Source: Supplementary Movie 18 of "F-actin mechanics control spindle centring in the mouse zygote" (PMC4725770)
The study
The authors film living one-cell mouse embryos, made by in vitro fertilization, through the first mitotic division. They test what F-actin, microtubules, myosins and cortical tension contribute to the position of the pronuclei and, later, of the chromosomes and spindle.

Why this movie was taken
It belongs to a set in which drugs are added in metaphase, singly or together. This embryo received both 1 µg/mL Cytochalasin D (depolymerizes F-actin) and 1 µM Nocodazole (depolymerizes microtubules). Histone-RFP marks the chromosomes (purple/magenta, Z-projection over 20 µm), overlaid on transmitted light (grey). Neither actin nor microtubules are labelled. Single panel, 4 frames, one every 15 min, spinning disk microscope, 37 °C. No clock is printed. The caption says both "in metaphase" and "from NEBD" (nuclear envelope breakdown), so the exact starting point is unsure. Scale bar 10 µm.

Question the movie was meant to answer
With both drugs present, where do the chromosomes lie in the embryo over time, and how much, if at all, do they move?

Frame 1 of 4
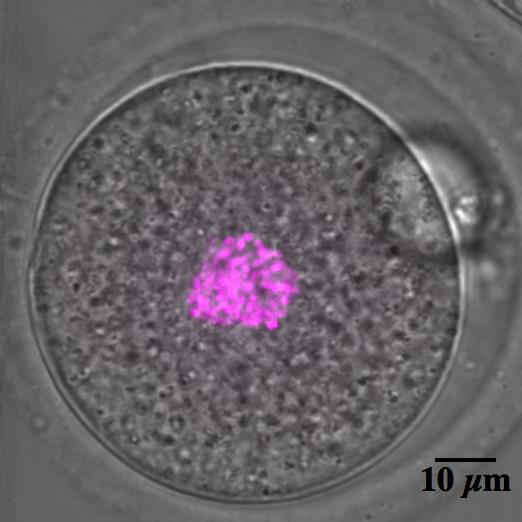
The mouse zygote is a single cell about 70 µm across that must place its first spindle near the middle so that cleavage gives two equal daughters. Normally, the two pronuclei move inward, their envelopes break down, and microtubules, nucleated without centrioles in the mouse, build two adjacent spindles around the parental chromosome sets, which then line up side by side (PMC8563290). Cytoplasmic F-actin and myosins can push or stir the contents, while cortical actomyosin sets surface tension. Here cytochalasin D and nocodazole should remove both filament systems, so the test is whether the chromosomes still move, or simply stay where they were left.

At this point the embryo is in mitosis with its chromosomes condensed and gathered into one loose, rounded cluster about 18 by 16 µm, in which histone-RFP resolves many short, separate bodies. No edge-on metaphase plate shows. That fits the loss of spindle microtubules or an early prometaphase, but a plate lying face-on would also look like a round group of dots in this projection. A single cluster suggests that microtubules had probably brought the parental sets together before the drugs acted: in a sibling embryo given nocodazole around envelope breakdown, two sets lie about 18 µm apart. The cluster lies within 1 µm of the cell centre, so centring had probably happened already. The cell is round and smooth, with no furrow, and a polar body beside it marks where meiosis ended.

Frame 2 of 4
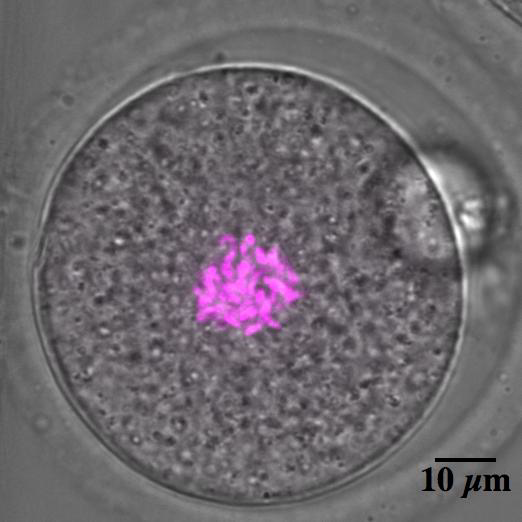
The chromosomes stay at the cell centre as a group while rearranging within it. Over these 15 min, histone-RFP goes from short, dot-like bodies to thicker, longer rods with gaps between them, and the pattern of individual bodies can no longer be matched to the one before. Granules across the whole cytoplasm stay recognisable and in place to within about 0.5 µm, so the cell has not tilted or left focus; the change belongs to the chromosomes. They have probably swung round or shifted by a few micrometres, perhaps as remaining spindle microtubules come apart, though neither filament is labelled. Condensation alone fits less well, because arrested human chromosomes shorten as they thicken (PMC12592473), whereas these look longer.

The cluster keeps its size, about 17–18 µm across, and no edge-on plate, poles or separating sets form. Loss of kinetochore attachment probably keeps the spindle checkpoint on, but an untreated zygote takes about 96 min from envelope breakdown to anaphase (PMC5575289), so 15 min without separation does not show it.

Measured against the cell outline or the granules, the cluster moves less than about 0.5 µm, so no net force is visibly carrying it and little stirs the cytoplasm. One interval cannot separate true immobility from very slow drift.

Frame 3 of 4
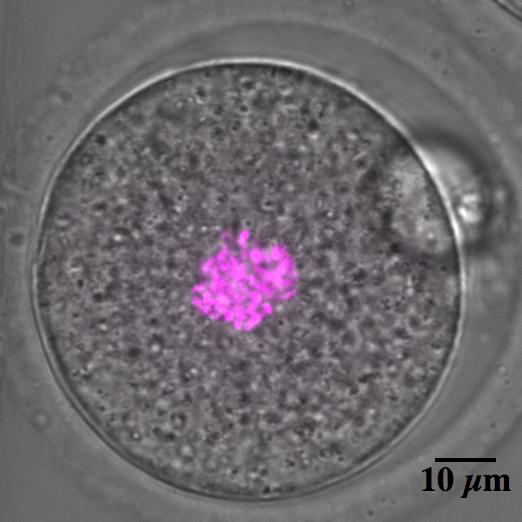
The chromosomes again stay where they were left. The whole embryo drifts slightly, carrying its outline, granules and chromosomes together, but relative to the cell outline the cluster moves only about 0.3 µm, within measuring error. Two consecutive intervals without displacement make a steady drift less likely and fit the absence of any filament system able to push or pull. A cluster this large, in crowded cytoplasm, probably diffuses too slowly to wander far in 30 min. Granules throughout the cytoplasm keep their relative positions to within about 0.3 µm, so bulk flow is minimal everywhere in the imaged plane.

Within the cluster, the chromosomes rearrange once more: histone-RFP shows shorter, rounder, more tightly packed bodies instead of rods, most of which cannot be matched to the previous pattern, while the cluster stays about 17–18 µm wide. Chromosomes turning end-on within the group would explain rods becoming dots; further compaction could add to it. The still granules again argue against a tilt of the whole cell. So motion inside the cluster continues without transport of the cluster, whether from thermal jostling, from microtubules not fully removed, or from a slow tumble of the group. No chromosome separation or furrow appears.

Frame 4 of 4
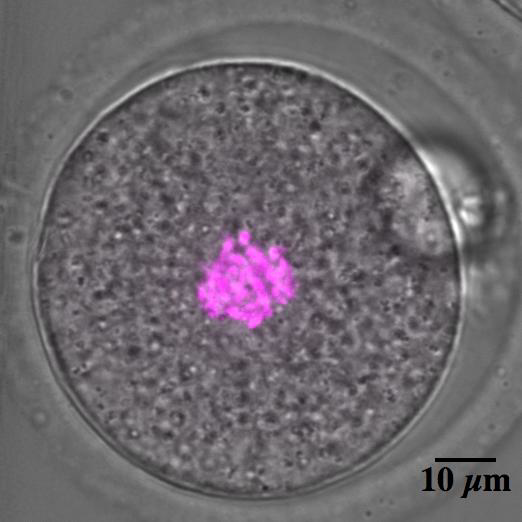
The chromosomes remain at the cell centre, and no transport has appeared over the roughly 45 min filmed. The cluster's midpoint shifts by only about 0.3–0.4 µm, mostly because one side draws in while the other sides nearly hold. Granules across the cytoplasm keep their places to within about 0.4 µm, so cytoplasmic flow looks minimal. This fits a cell without working filaments, where crowded cytoplasm probably holds the cluster passively. Without single-drug embryos, the movie cannot say which filament system normally moves it.

Inside the cluster the chromosomes appear to be settling. For the first time their pattern is partly recognisable from the frame before, including the body that protrudes at one edge. The cluster narrows from about 17 to 16 µm, and histone-RFP bodies look more merged, so chromosomes may be packing together or compacting; overlap in the projection could also produce so small a change. One quiet interval cannot show that internal motion has stopped.

The chromosomes stay condensed and unseparated. Checkpoint arrest is expected with nocodazole, but 45 min is shorter than a normal first mitosis (90–120 min; PMC5575289), so the movie does not prove it. The missing furrow adds nothing: in a sibling given cytochalasin D alone, chromosome sets separate while the cell stays round.

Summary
A mouse zygote must keep its chromosomes near its middle so that the first cleavage gives equal daughters. Microtubules normally gather and align the chromosomes, while actin and myosin can move cytoplasm and set cortical tension. This embryo received drugs against both filament systems, although neither is labelled, so their loss is inferred. At 0 min the chromosomes were condensed, already central and in one cluster, in a cell about 70 µm across; whether they were unaligned or on a plate seen face-on cannot be told. By 15 min histone-RFP showed longer rods, and by 30 min shorter, packed bodies; in both intervals the individual pattern changed beyond recognition. By 45 min it was partly recognisable from the frame before, as if the chromosomes were settling. The cluster's width changed from about 18 to 16 µm, but its centre stayed within about 1 µm of the cell centre. Granules throughout the cell also held their places. No chromosome separation formed, as expected under checkpoint arrest, but 45 min is shorter than a normal first mitosis (90–120 min; PMC5575289), so arrest is not shown. The simplest reading is that, without force-generating filaments, crowded cytoplasm holds the cluster passively.

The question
The chromosomes lie at the cell centre in all four frames. Relative to the cell outline they move less than about 0.5 µm per 15 min interval, with no consistent direction; larger apparent shifts come from drift of the whole embryo. For this embryo's projected position the answer is clear, and comparing frames 1 and 4 shows it best. The movie answers only partly what holds or moves the chromosomes. They began centred, so it cannot test whether an off-centre cluster would be recentred. Motion in depth is hidden, only 45 min were sampled, and one embryo cannot assign roles to actin or microtubules. In companion movies, granules are harder to recognise after 30 min in the control and in the embryo given cytochalasin D in metaphase, and somewhat harder in the one given nocodazole in metaphase, than here. That fits less stirring with both drugs, but these are single embryos with different optics.

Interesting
First, the chromosomes stay in one cluster rather than scattering, in all frames. Crowded cytoplasm, remaining membranes around them or chromosome surface adhesion could hold them. The cohesion is clear; its cause is a guess. Imaging membranes and injecting inert beads of similar size would help to separate these. Depleting Ki-67 would not test adhesion cleanly, because early-mitotic chromosomes lacking it stick together more (PMC8786303); adding Ki-67 to see whether the cluster loosens would be a better test.

Second, chromosomes change apparent shape and arrangement between frames 1 and 2 and again between 2 and 3, while granules keep theirs, and then change less. This probably means local chromosome motion without transport, perhaps ending as the last microtubules are lost. Confidence is moderate: the still granules exclude a tilt of the whole cell, but not a tumble of the cluster itself. Fast three-dimensional tracking of labelled kinetochores, together with labelled microtubules, would test it.

Third, maternal and paternal chromosomes cannot be told apart within the single cluster. In untreated mouse zygotes, two separate spindles keep the sets apart throughout the first mitosis (PMC8563290), and in a companion embryo given nocodazole around envelope breakdown two groups stay 18–20 µm apart for 3 h. Here the sets had therefore probably been brought together before the drugs acted, but whether they mixed I cannot judge. Parent-specific centromere labels would show whether the boundary survives without microtubules.

